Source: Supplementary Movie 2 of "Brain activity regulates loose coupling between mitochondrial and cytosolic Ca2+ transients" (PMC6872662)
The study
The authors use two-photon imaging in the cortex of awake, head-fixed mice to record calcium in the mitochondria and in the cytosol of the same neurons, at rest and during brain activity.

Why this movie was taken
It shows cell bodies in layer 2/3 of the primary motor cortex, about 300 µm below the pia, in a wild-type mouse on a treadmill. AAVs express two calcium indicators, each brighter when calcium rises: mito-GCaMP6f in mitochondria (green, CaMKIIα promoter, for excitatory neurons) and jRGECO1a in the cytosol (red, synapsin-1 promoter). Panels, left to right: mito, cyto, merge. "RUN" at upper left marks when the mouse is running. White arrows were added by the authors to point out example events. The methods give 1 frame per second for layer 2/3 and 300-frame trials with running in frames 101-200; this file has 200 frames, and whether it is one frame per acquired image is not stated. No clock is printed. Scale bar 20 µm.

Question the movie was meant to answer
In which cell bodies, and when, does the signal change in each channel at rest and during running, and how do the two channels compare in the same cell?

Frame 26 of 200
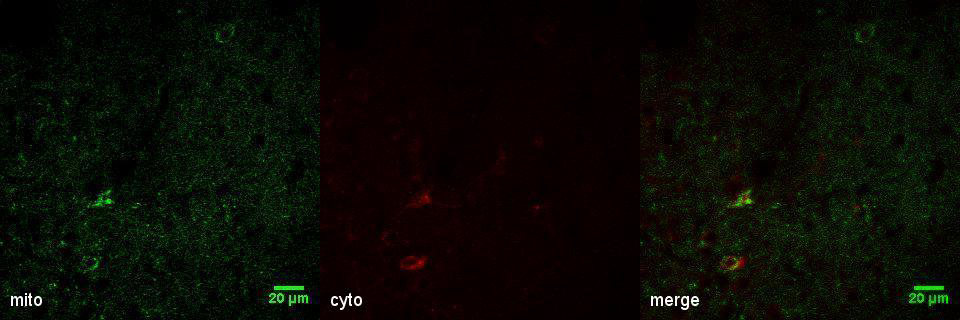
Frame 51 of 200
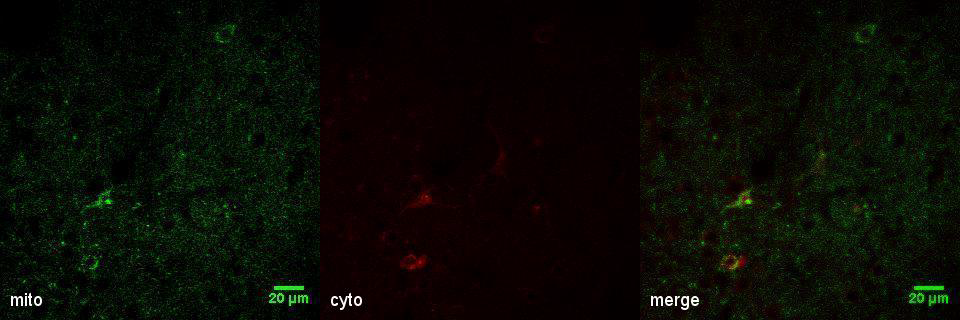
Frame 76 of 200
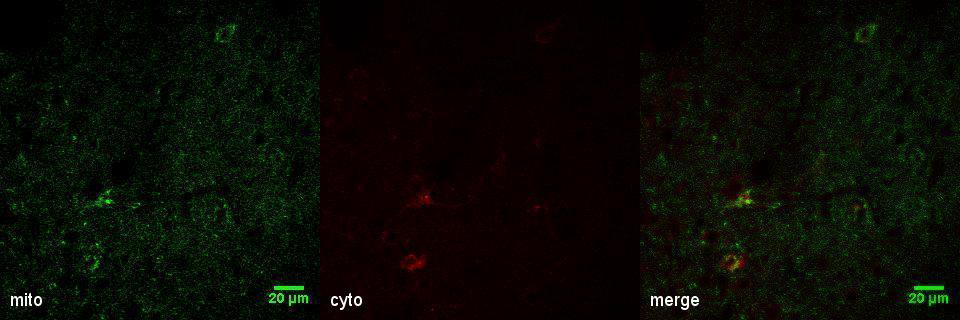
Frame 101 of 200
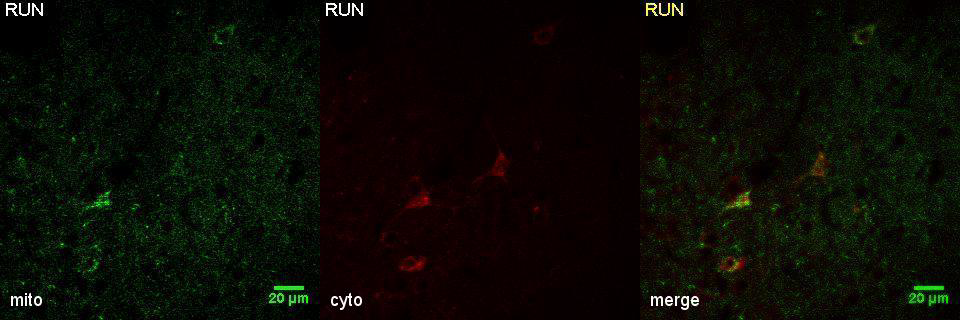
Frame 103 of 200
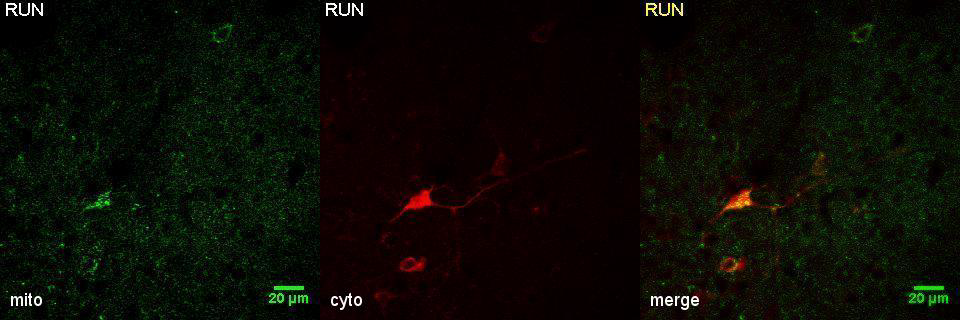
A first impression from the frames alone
Mitochondrial responsiveness falls after the first burst and returns after about 100 frames of ring dimming. Bursts near 4, 35 and 65 are similar in jRGECO1a, but only the first gives a clear mitochondrial step. The ring then dims (faint by 131-171), and the burst at 174-175 nearly doubles it within about one frame. This is a second cell with the same pattern as the third soma, and it also shows apparent recovery. Inference: the capacity for fast uptake may reset as the matrix empties, over tens of seconds to minutes. The 175 burst was somewhat larger and focus drift could have dimmed the ring, so the cause is not established.

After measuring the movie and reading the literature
Mitochondrial calcium steps shrink after the first burst
In one mouse motor-cortex neuron the first calcium burst strongly filled the mitochondria and two nearly equal bursts added about half as much or less; a large response came back about 110 frames later, but to a burst about 40% bigger, so a reset of the mitochondria is not shown.

What cannot be tested comes first. A reset of uptake as mitochondria empty needs size-matched bursts after emptying and a calcium-insensitive mitochondrial marker. Neither is in these files, so the recovery half of the claim is undecided.

The fall in response is real in the upper neuron. Cytosolic bursts at frames 4, 35 and 65 peak at 84, 79 and 80, with integrals within about 9%. The mitochondrial ring steps up by 21.7, 8.8 and 10.6. The difference survives four window lengths, though the first burst has only two frames before it. Control puncta rise by 4.5 at the second burst, so its step may be smaller still; the third burst is clean. Later bursts are therefore weaker, not silent.

The ring does not dim steadily after the first burst. It climbs in stages at rest and falls mainly during running, when focus shifts and static puncta also lose 15-20%. Some calcium loss probably remains, because the best-matched run frames are still dimmer. At 174-175 the ring doubles in one frame with puncta flat. That burst is the largest: peak 107, integral about 40% above the second and third.

Size explains much of this: across seven events step size follows cytosolic size (Spearman 0.89), and adding ring level improves a simple fit only from R2 0.92 to 0.96. Size does not explain all. A law fitted to the other three large bursts predicts 12-13 for the first; 22 was seen. In the third soma the first burst gave +24.9, and a later, smaller burst in the same focus gave +1.1. An equal 12-frame integral at 154 gave -0.7, in shifted focus.

Several measurements go against a reset. The third soma did not recover after losing 37-42% of its signal. The main soma kept stepping while loaded (+35, +27, +17), with some saturated pixels. In Movie 1 a dendrite with no earlier clear rise ignored one burst and answered a stronger one. The paper's Supplementary Fig. 4 shows large bursts failing from baseline.

So weakening is seen in 2 of 3 somas with repeated bursts, in one movie; a large step returned in 1, to an unmatched burst. My inference is steep size dependence plus partial weakening after loading. Slow efflux, uniporter regulation and mild sensor compression are untested causes.

The source paper plots steps that fail and return but, in what I read, does not relate them to matrix load. Slice work already reports minute-long recovery and steep rate dependence. This is a new case of a known kind.

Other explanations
1. Burst size alone (supralinear uptake): about 25%. For: order of steps follows size; Movie 1 dendrite. Against: b1 exceeds the size prediction; third soma burst at 82 in steady focus. 1 Hz sampling may hide size differences.
2. Matrix-load refractoriness that resets on emptying (first reader): about 10% as main cause. For: b1-b3; third soma. Against: b4 size confound, no recovery in the third soma, staircase in the main soma, and baseline failures in Supplementary Fig. 4.
3. Compression of mito-GCaMP6f at high load: about 5% as whole cause. Against: b4 took the ring to about 73, above the 51-57 after b2 and b3. Mild compression is not excluded.
4. Focus or motion: about 3% for the steps, but it contributes to the dimming and perhaps to b2 (puncta +4.5). b4 is not explained by it (puncta -1.6).
5. Chance coupling, the authors' frame: about 2% alone; four bursts cannot exclude it.

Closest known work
Nearest: PMC6872662 (source, opened): same movie, loose coupling, plotted steps that fail and return (Supplementary Fig. 4). Left as new: near-equal bursts in one soma with a measured halving of the step.
PMC9440007 (opened at keyword passages): slice pyramidal neurons; mito calcium recovers over minutes (somatic tau 145 s), steep dependence on firing rate, sensor saturation contributes. Differs: evoked trains; no repeated matched bursts in the passages read.
PMC8906805 (opened at keyword passages): cortical slice; strong frequency sensitivity (abstract), large elevations stay high for tens of seconds. Differs: no load-dependent reset in the passages read.
PMC4086884 (opened at keyword passages): mast-cell line; cytosolic oscillations pass to the matrix, a contrast case.
Calcium-dependent uniporter inactivation is a lead from memory; searches 20, 21, 27, 28, 32 gave no opened paper testing it in neurons in vivo.

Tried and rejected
Focus as source of b1, b3 and b4: rejected by flat puncta and stable correlation; for b2 only partly (puncta +4.5). Saturation in the ring: none found. Bleed-through: does not fit the decay. Ceiling of the indicator at b2-b3: rejected, b4 goes higher. First-frame codec dimming: unlikely, puncta equal (45.1 against 44.4). Only the first burst gives a step: rejected. Automated Movie 1 trace at frames 84-87: discarded because an authors' arrow lies in the region; judged by eye.

